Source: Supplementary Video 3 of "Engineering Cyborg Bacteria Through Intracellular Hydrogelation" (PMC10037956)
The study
The authors infuse E. coli with a PEG-diacrylate monomer and a photoinitiator using one freeze-thaw cycle, crosslink it with UV-A light into a hydrogel inside the cytoplasm, and compare the treated bacteria ("Cyborg Cells") with the original, non-hydrogelated bacteria ("Wild Type").

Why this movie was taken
It is the untreated control of one of two pairs of recordings (strains BL21 (DE3) and MG1655, each untreated and hydrogelated) made to examine motility. This one shows Wild Type E. coli MG1655, with no hydrogel. It is a single greyscale panel that looks like transmitted light; no fluorescent marker is indicated. The supplement describes it as real-time tracking. It has 100 frames; the figure legend gives 100 frames as about 5 s, so about 0.05 s per frame. No clock is printed. The white bar at lower right is unlabelled; the matching figure panel gives its scale bar as 5 µm, probably the same here, but this is not confirmed.

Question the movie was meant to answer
Do individual bacteria change position or orientation over these few seconds, and if so, how?

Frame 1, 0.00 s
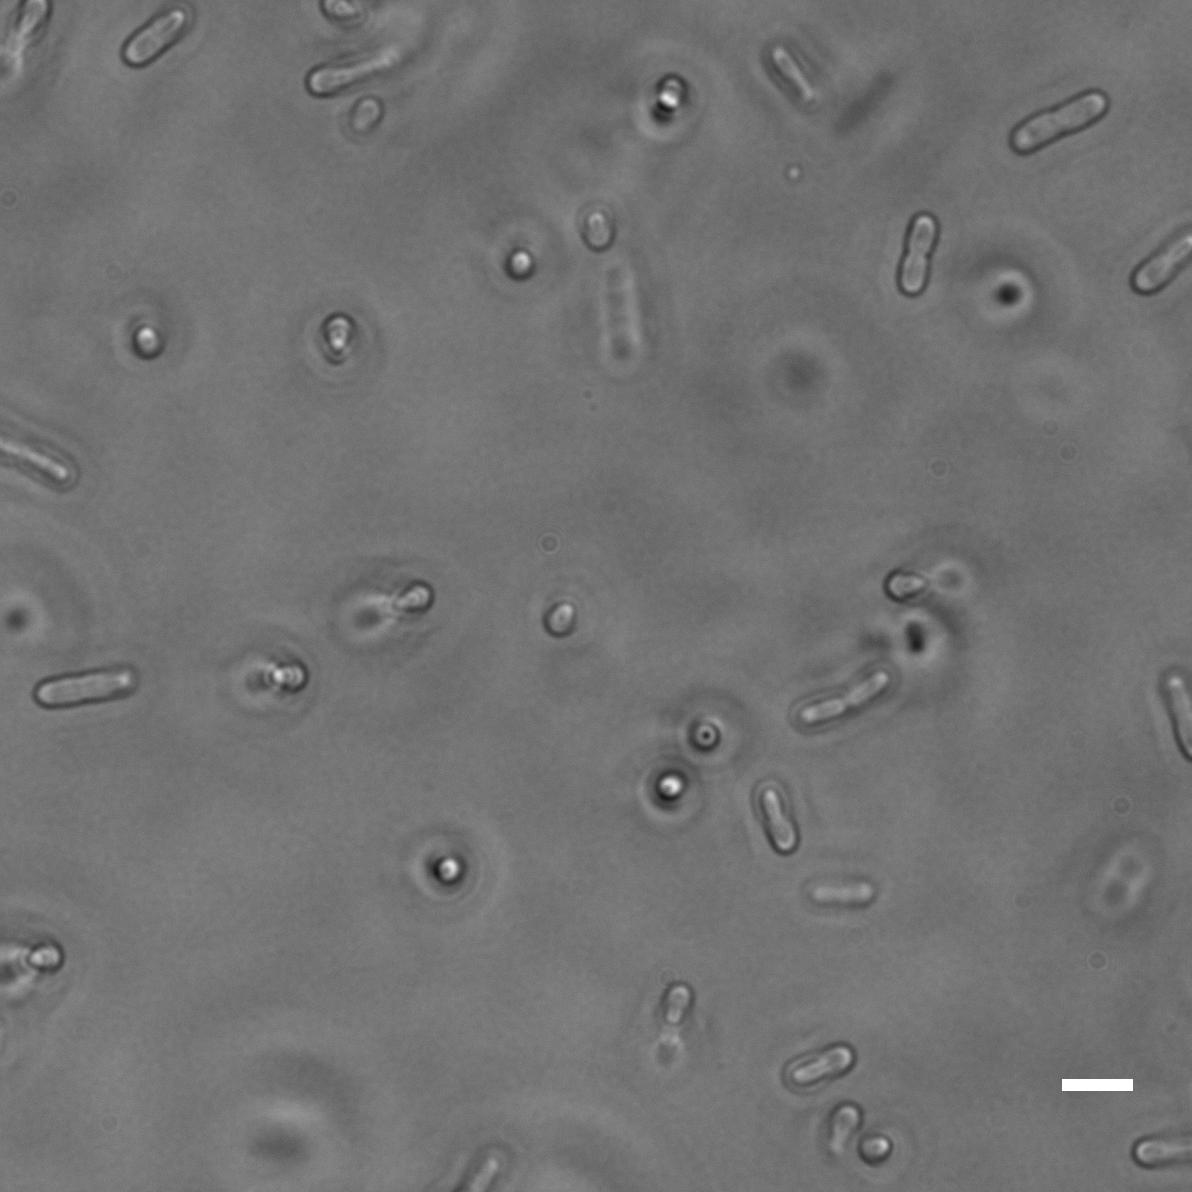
These are untreated E. coli MG1655, rods with a stiff peptidoglycan wall between two membranes and a fluid cytoplasm with no hydrogel. In motile E. coli, membrane motors powered by the proton gradient turn several helical flagella. Counterclockwise rotation bundles the filaments and drives a run of typically 20–30 µm/s; clockwise rotation of one or more motors loosens the bundle, and the cell tumbles to a new heading. Flagella are too thin to see here, and MG1655 stocks vary in how strongly they express them, so swimming has to be inferred from displacement. A cell that is not swimming can still jiggle and rotate by Brownian motion, or pivot if one pole sticks to the glass. The recording asks which of these occurs, as a baseline for the gelled cells.

At this moment the population is dispersed through the depth of the liquid. Some rods lie flat in focus, others tilt with one pole sharp and the other blurred, and the compact, ringed spots are probably rods seen end-on. Several rods narrow at midcell, most clearly the upright one in the close-up, suggesting that division was under way when they were sampled. A 5 µm bar would make the flat rods about 2 µm wide, whereas E. coli is usually 0.7–1 µm wide (0.7 µm in PMC5435708). The bar is therefore probably nearer 2 µm and the rods 2–3 µm long, which matters because short rods turn much faster by thermal motion. Cell outlines look intact, but one frame cannot show who is moving.

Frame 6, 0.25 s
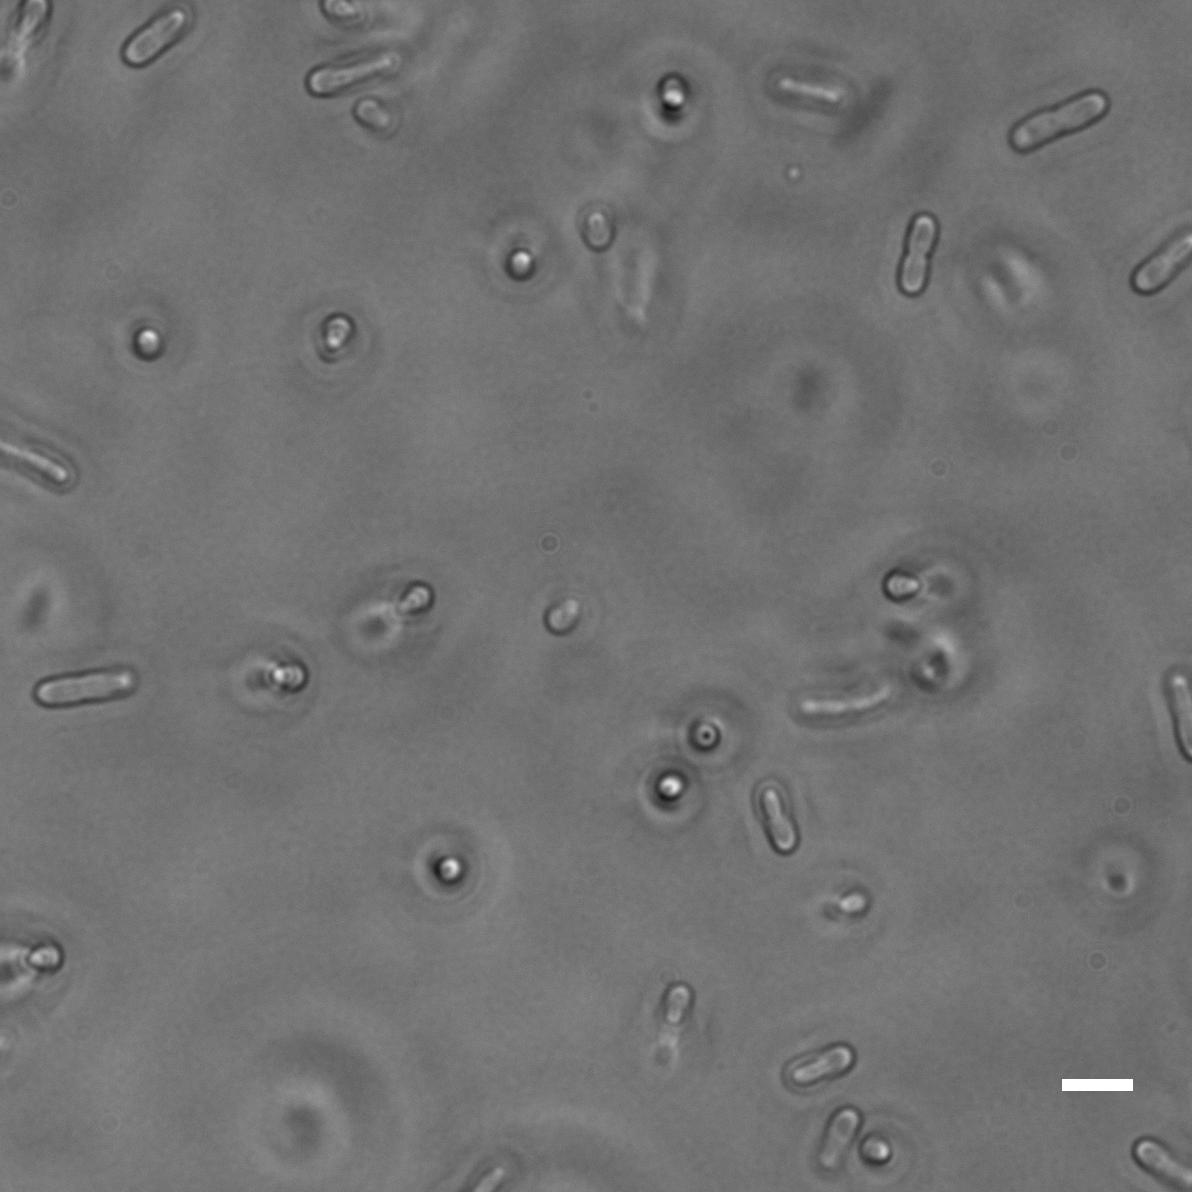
The population splits into cells that turn and cells that stay put, and no in-focus cell makes a clear run: at 20–30 µm/s a swimmer would have travelled 5–7.5 µm, two to three body lengths. Near the top, one rod swings by about 40°, mostly within the first 0.1 s, while its centre shifts less than a micrometre. Brownian rotation of a free rod 2–3 µm long in water would typically give 15–20° over this interval, so the turn is large for thermal motion, but one event cannot establish flagellar torque. The rod near the lower right corner swings about one nearly fixed pole, as expected if that pole is stuck. The long rod beside the pair of end-on cells turns about 18°, and the short rod below it begins to tip up from lying flat.

Many flat rods do not move, including the constricted upright one, and several end-on cells stay upright. These are probably held on the glass, so fewer cells may be freely suspended than I first implied.

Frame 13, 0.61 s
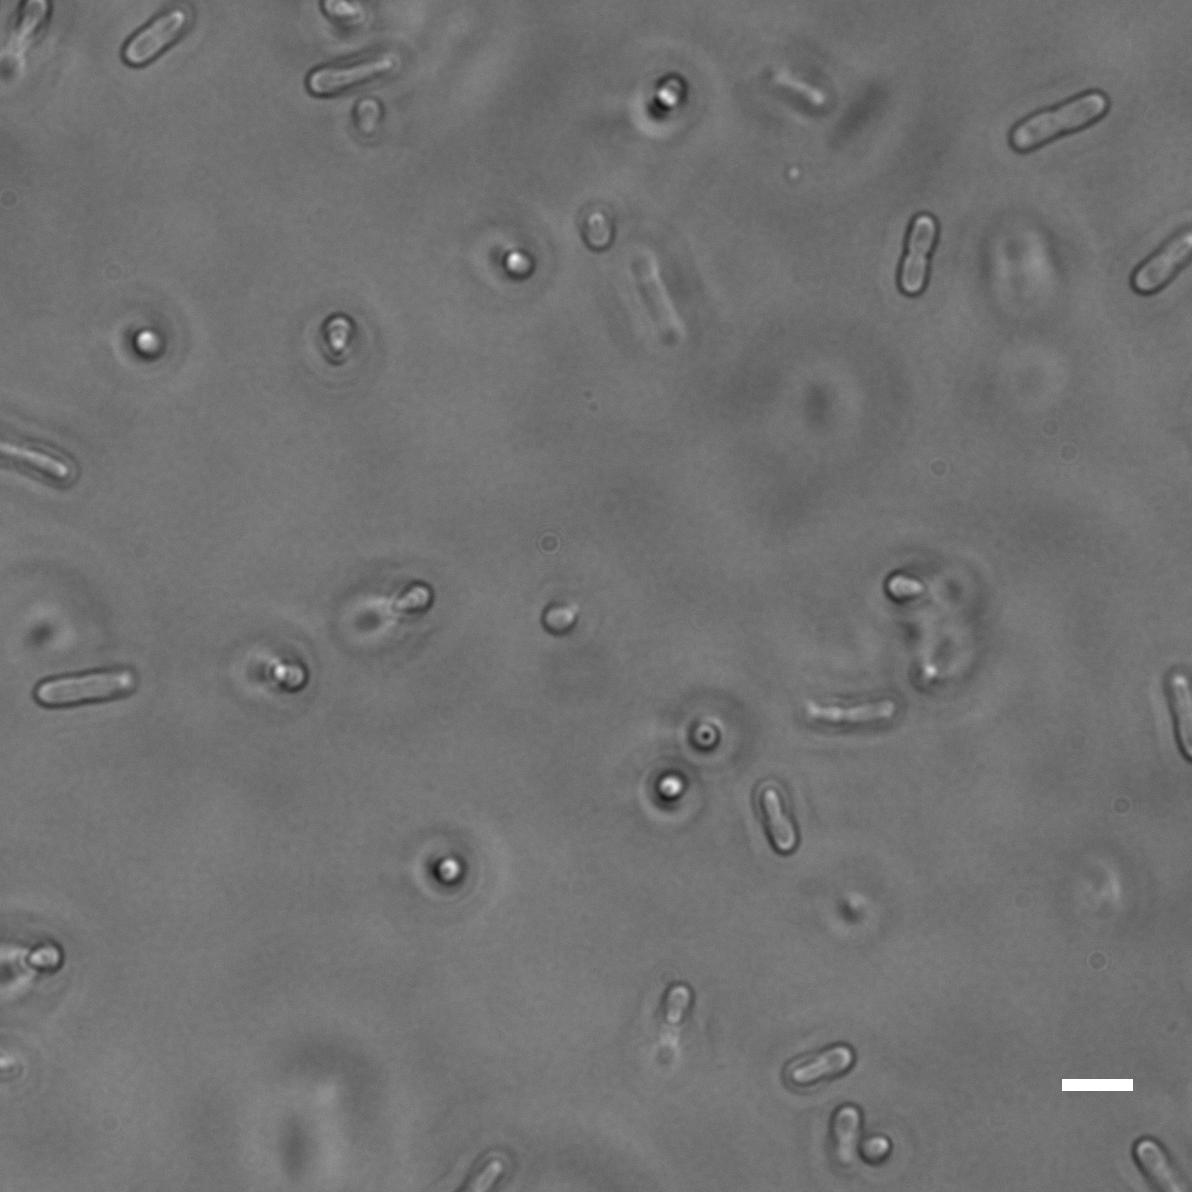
The mobile cells keep reorienting without travelling. The long rod beside the end-on pair rocks rather than spins: it swings about 25° by 0.5 s, then partly back, while its centre shifts by a small fraction of its length. The blurred rod left of the constricted upright cell turns about 30°, mostly in the first 0.15 s, then largely holds its new heading. Other cells tilt: the small one right of the pair of end-on cells fades into a dark, defocused spot, so it has tipped or moved in depth.

Several tilted cells, such as the short one at mid-field, keep one sharp pole in place while the other end sweeps, as expected if that pole is stuck to the glass. The flat rods remain still.

Reversals like these are what independent thermal kicks produce, although a wobbling flagellar drive is not excluded. Tilt out of the plane can also exaggerate apparent turns. There is still no clear run.

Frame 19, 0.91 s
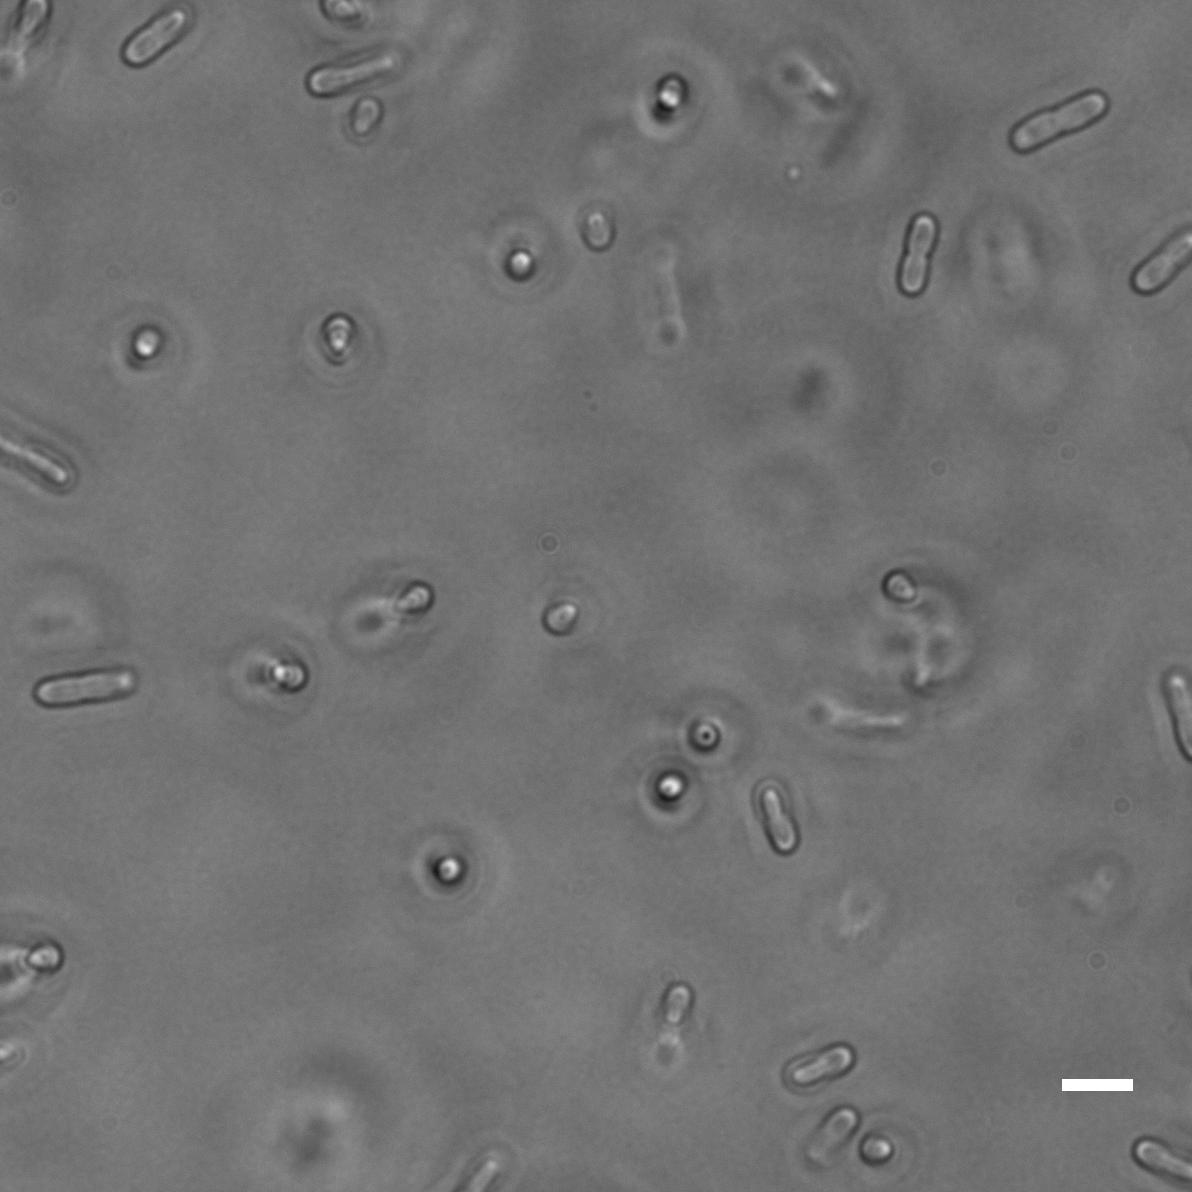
The loose cells rock and tip about nearly fixed centres, which points to thermal jostling more than to sustained flagellar drive. The long rod beside the end-on pair swings roughly 10° one way, levels, then dips the other way as one end leaves focus, while its centre moves less than about a micrometre. The blurred rod left of the constricted upright cell swings about 15°, snaps back, then swings again. Swings of this size are plausible for Brownian rotation.

The lower-right rod turns roughly 30° about its stationary pole, and the short mid-field cell also keeps one pole in place while its body redirects. Elsewhere, E. coli tethered by a single flagellum typically spin several turns per second; the lower-right rod stays within one sector, so its pole is probably stuck to the glass rather than turned by a motor. The flat rods remain still, and no in-focus cell runs.

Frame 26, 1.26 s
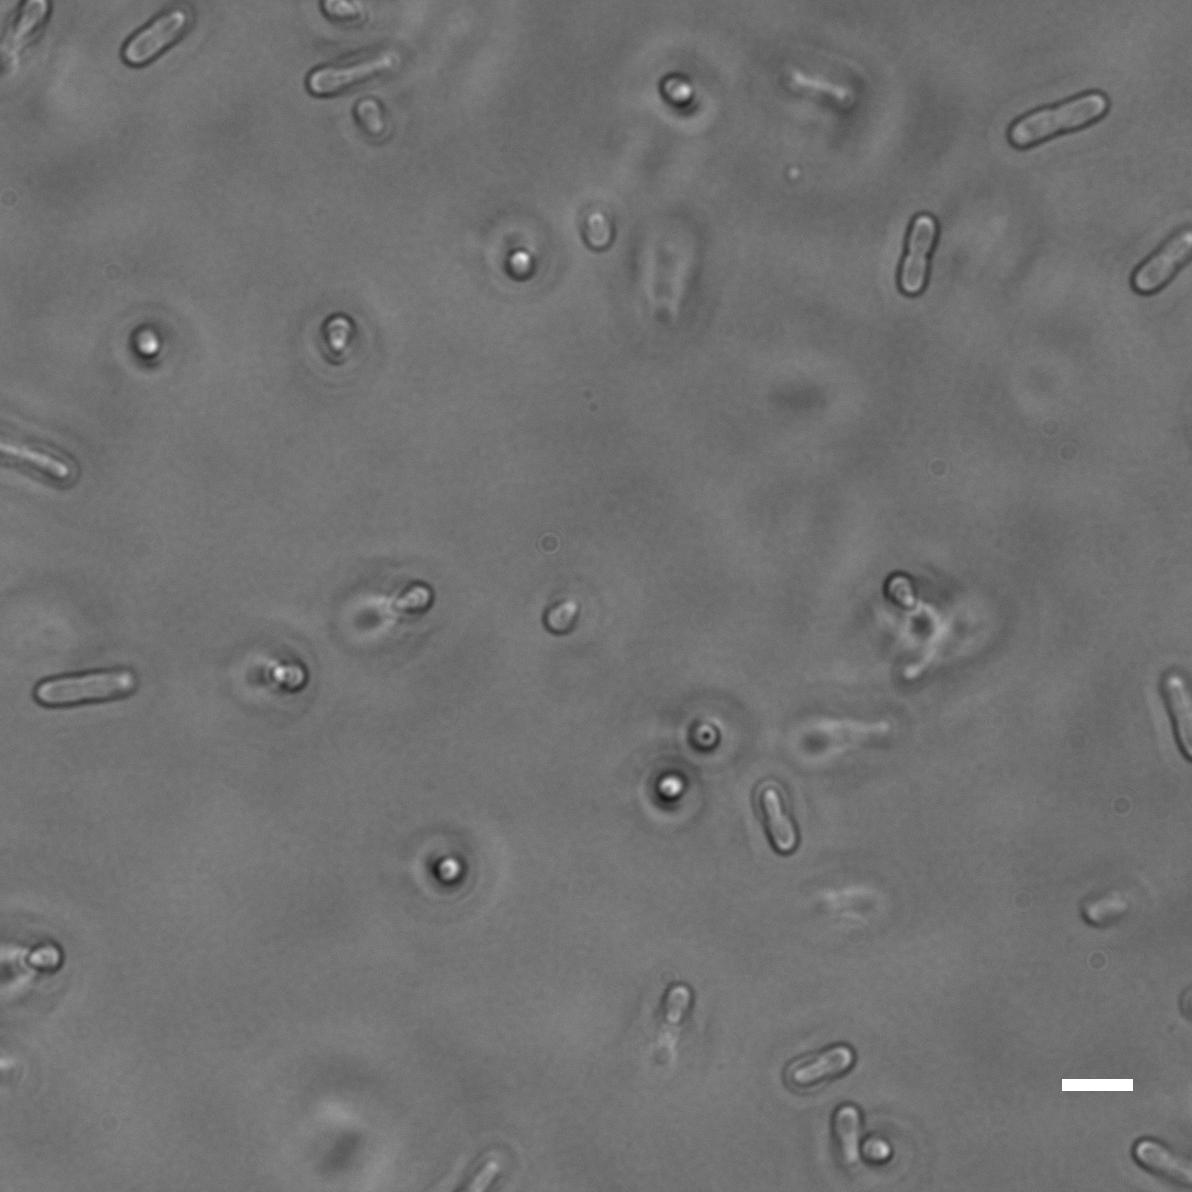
Loose cells keep turning and tipping without travelling. The dark, out-of-focus rod below and left of the constricted upright cell swings by some 60° toward horizontal by 1.16 s, then only wavers, its centre barely shifting. A short cell in the lower right comes into focus almost upright, then by about 1.16 s has turned some 40–50° toward level, about half a micrometre from where it appeared. These turns are about twice what Brownian rotation typically gives cells of this size in 0.25 s, but short or steeply tilted cells can swing this far in projection. Thermal motion remains sufficient, and nothing here requires motor torque.

Near the bottom, the rod beside the end-on cell swings 30–40°, mostly between 1.01 and 1.16 s, while its sharp pole hardly moves, which again suggests a stuck pole. Most flat rods hold still, though the waisted one at upper right seems to pivot a few degrees, so its attachment may be partial. No in-focus cell runs.

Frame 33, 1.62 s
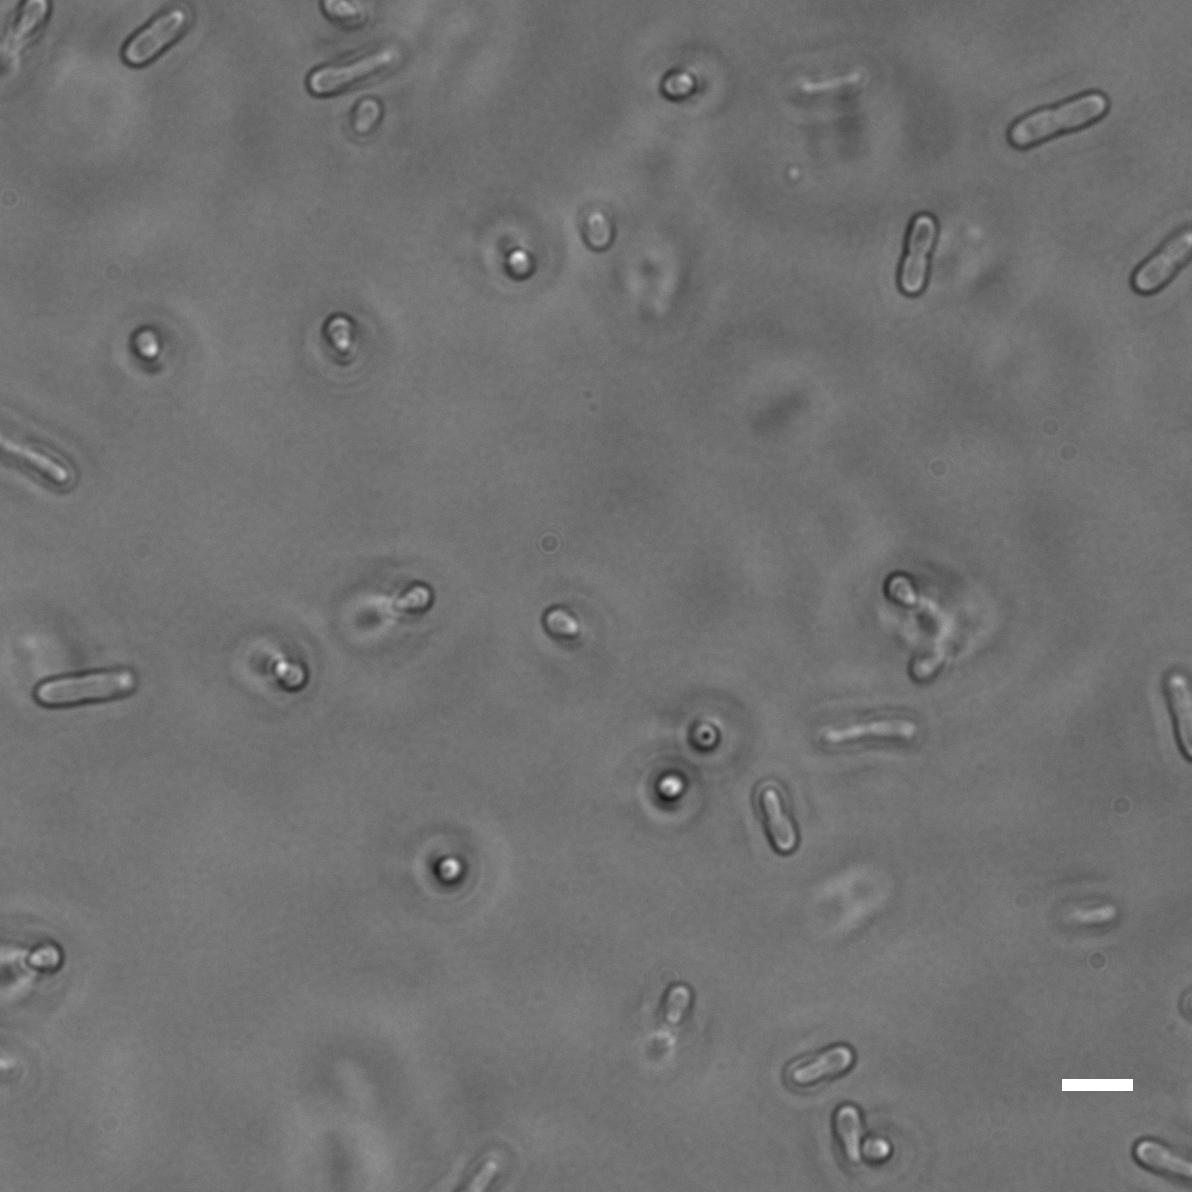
The loose cells still reorient without running. The rod beside the end-on pair has one end out of focus until about 1.52 s, when it levels into focus, then swings about 15–20° within 0.1 s. At roughly 3 µm long it should typically turn about 9° in that time by Brownian rotation, so the swing is at the high end but not beyond thermal motion, and residual tilt could exaggerate it. Its net shift is about 1 µm, part of which may be the levelling itself, so this is not a run.

The short mid-field cell sweeps through roughly a quarter turn about its nearly fixed pole, while the blurred rod left of the constricted cell shortens in projection as it tips toward end-on. These unlike movements argue against shared flow. The flat rods stay put, consistent with attachment along their length.

